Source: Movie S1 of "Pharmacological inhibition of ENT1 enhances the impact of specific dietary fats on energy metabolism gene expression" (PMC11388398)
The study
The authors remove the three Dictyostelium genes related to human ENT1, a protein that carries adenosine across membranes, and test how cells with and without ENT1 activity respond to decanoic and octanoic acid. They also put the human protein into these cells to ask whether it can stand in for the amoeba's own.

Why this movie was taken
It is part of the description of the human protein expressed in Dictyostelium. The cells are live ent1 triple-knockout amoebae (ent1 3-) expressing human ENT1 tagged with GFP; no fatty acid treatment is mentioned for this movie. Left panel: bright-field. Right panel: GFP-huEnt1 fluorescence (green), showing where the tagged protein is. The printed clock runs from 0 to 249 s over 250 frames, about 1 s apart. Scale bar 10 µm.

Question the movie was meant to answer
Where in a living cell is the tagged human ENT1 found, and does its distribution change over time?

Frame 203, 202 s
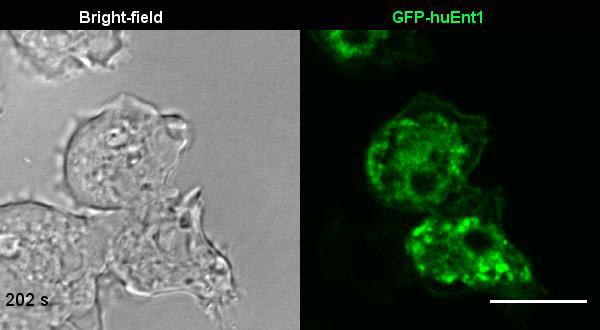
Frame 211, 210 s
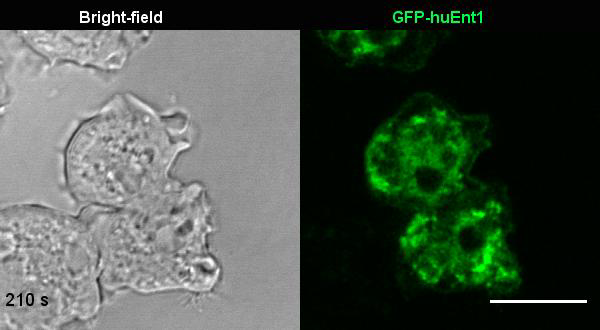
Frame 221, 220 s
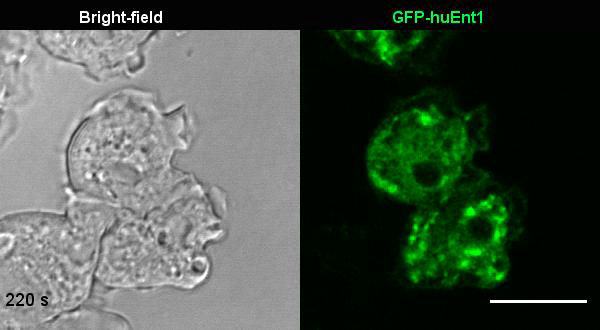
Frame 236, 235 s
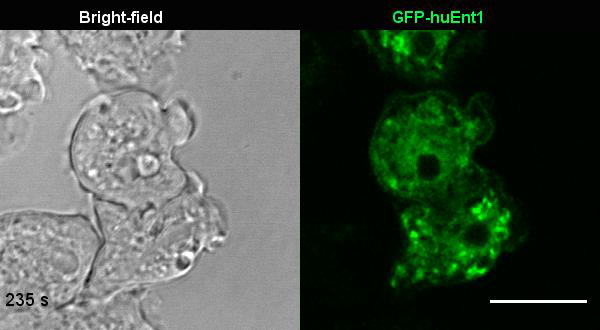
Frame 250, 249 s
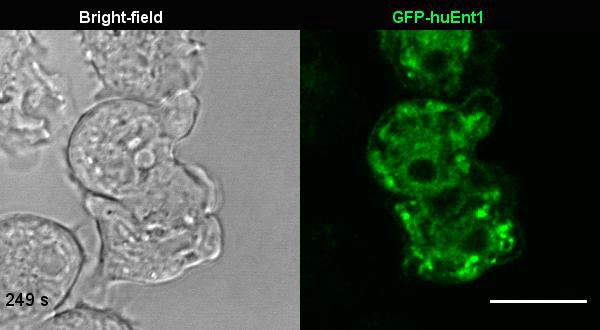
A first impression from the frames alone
A huEnt1-bordered vacuole vanishes within one second at the cell edge and its membrane signal appears to stay inside. Frames: the vacuole lies directly under the edge and is still present at 241 s. The notes record it gone at 242 s, its dark hole in the label filling in that same second, and the surface line there not brightening. Knowledge: Dictyostelium contractile vacuole bladders empty by brief fusion without flattening into the plasma membrane. Inference: huEnt1 probably sits on a discharging compartment and is held back from the surface. This would explain how internal huEnt1 can stay abundant while the surface pool stays small. It is one event in one plane. The neighbour's nuclear outline also loses contrast by 249 s, so a slow focus or height change in this cell runs alongside the event.

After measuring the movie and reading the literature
An edge vacuole empties; labelled transporter seems retained
In one amoeba carrying a tagged human nucleoside transporter, a small vacuole under the cell edge disappears between two images one second apart, and label fills its place while the nearby cell surface hardly brightens, which fits (but does not prove) a vacuole that opened briefly and emptied without merging into the surface.

Dictyostelium keeps water balance with contractile-vacuole bladders that swell, dock at the surface and empty. The source paper already places GFP-tagged human ENT1 on this system, on endocytic vesicles and on the plasma membrane, citing this movie. What could be new is what happens to the protein at discharge. The organelle, the pore and fusion outside the plane could not be tested: there is no marker, no z-stack and 1 s sampling.

The disappearance is real, in one vacuole of one cell. A disc 1.0-1.4 µm wide, followed for about 40 s, is sharp at 241 s and gone at 242 s. Local bright-field change is 46.9 against 18-33 before, with the rest of the cell unchanged. Label at the centre doubles, 43 to 86, and the surrounding disc rises 75 to 100, a rise matched by 0.07% of 1,453 comparison site-frames.

The surface result is weaker. The adjacent edge goes from 40.5 to 45.4, inside its earlier range, but 6.1% of background changes are as large. It equals about 7-8% of the rim excess; 25% would have read about 57. So a large local transfer is excluded in this plane and a small one is not.

Two parts of the description need trimming. The vacuole is only partly bordered by label, dim on its outward face, and a steady hole exists only for about the last 13 s. Focus is a minor worry: nuclear contrast drifts without a step.

Movie S2 repeats it in part, in one cell. One clear and one weak loss under the edge show no edge gain (24.8 to 24.1; 25.9 to 23.1), where a 25% transfer would show. Neither shows the strong local label rise: core 35 to 39 and 50 to 49, and the disc fell from 83 to 64 in the weak one. The vacuole left at the first site may be a remnant or a refill.

The best reading is contractile-vacuole discharge by brief fusion with most membrane kept inside, an inference. Post-lysosome exocytosis is the strongest rival, since huENT1 is on endocytic vesicles. That retention explains the small surface pool is not supported.

Kiss-and-run discharge is established for this organelle, and a transporter on both vacuole and surface is known. PMC5012570, the nearest paper opened, even reads surface patches as exocytosed vacuoles. What remains is a possible new cargo following a known rule. A vacuole marker with fast TIRF over many discharges would settle it.

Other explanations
1. Post-lysosome exocytosis, about 20%. For: huENT1 is on endocytic vesicle membranes (Fig. 4B, Fig. S9); post-lysosomes are about 2 µm and fuse with the surface; no refill seen here. Against: abruptness and, weakly, the vacuole left at the same site in Movie S2.
2. Vacuole moved out of plane, about 8%. For: slow nuclear contrast loss in this cell. Against: bright-field would blur it rather than erase it in 1 s; no step in the nucleus or elsewhere.
3. Full collapse into the plasma membrane at the upper or lower surface, or with fast dilution, about 15%. For: single plane, slow sampling, small edge rise. Against: edge nearly flat in the first frame; label up locally.
4. Internal fusion or collapse into the tubular network without discharge, about 7%. For: label rises locally. Against: position under the edge; volume lost in 1 s.
5. Frame splice, duplicate or display change: excluded; no duplicates and no jump in the main cell.
(1-4 overlap: rival 3 concerns membrane fate, the others identity or event.)

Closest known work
Nearest opened: PMC5012570 (passages). Same: tagged membrane proteins (tetraspanins) on contractile-vacuole bladders and tubules, and a statement that discharge is through a pore in a giant kiss-and-run. Differs: another protein, no single-event surface measurement in the passages read, and it reads plasma-membrane TspC patches as exocytosed vacuoles, which runs against strict retention. Left as new: only that huENT1 may follow this rule, from 1 event here and 2 in Movie S2.
PMC7262877 (opened, passages): GFP-dajumin vacuoles fill and expel, mean 33.5 s, in water; also post-lysosome exocytosis.
PMC9344532 (opened, passages): vacuoles at the cell rear, kiss-and-run.
PMC2653498 (opened, passages): AmtB transporter on plasma membrane and contractile vacuole.
PMC3315810 (Essid 2012) and PMC2119701: tried, not available; known only through citations.

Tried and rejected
Template tracking, region frame differences, hole/ring/edge time courses, synthetic transfer controls in both movies, background distributions of edge and label change, a diffusion estimate, angular rim profile and nucleus contrast. The first nucleus tracker locked on to background and was discarded; in its replacement the main cell's fit sat on the search-box boundary and is not used. Edge-band values before f228 had too few pixels. The screen for abrupt losses mostly found edge motion, a stage or scan shift at f193-195 and cells entering; among the main-movie candidates viewed only the target was a clean loss. It was not a full census of vacuoles. Dropped: the claim that local label rise repeats in Movie S2, and the claim that retention explains the small surface pool.

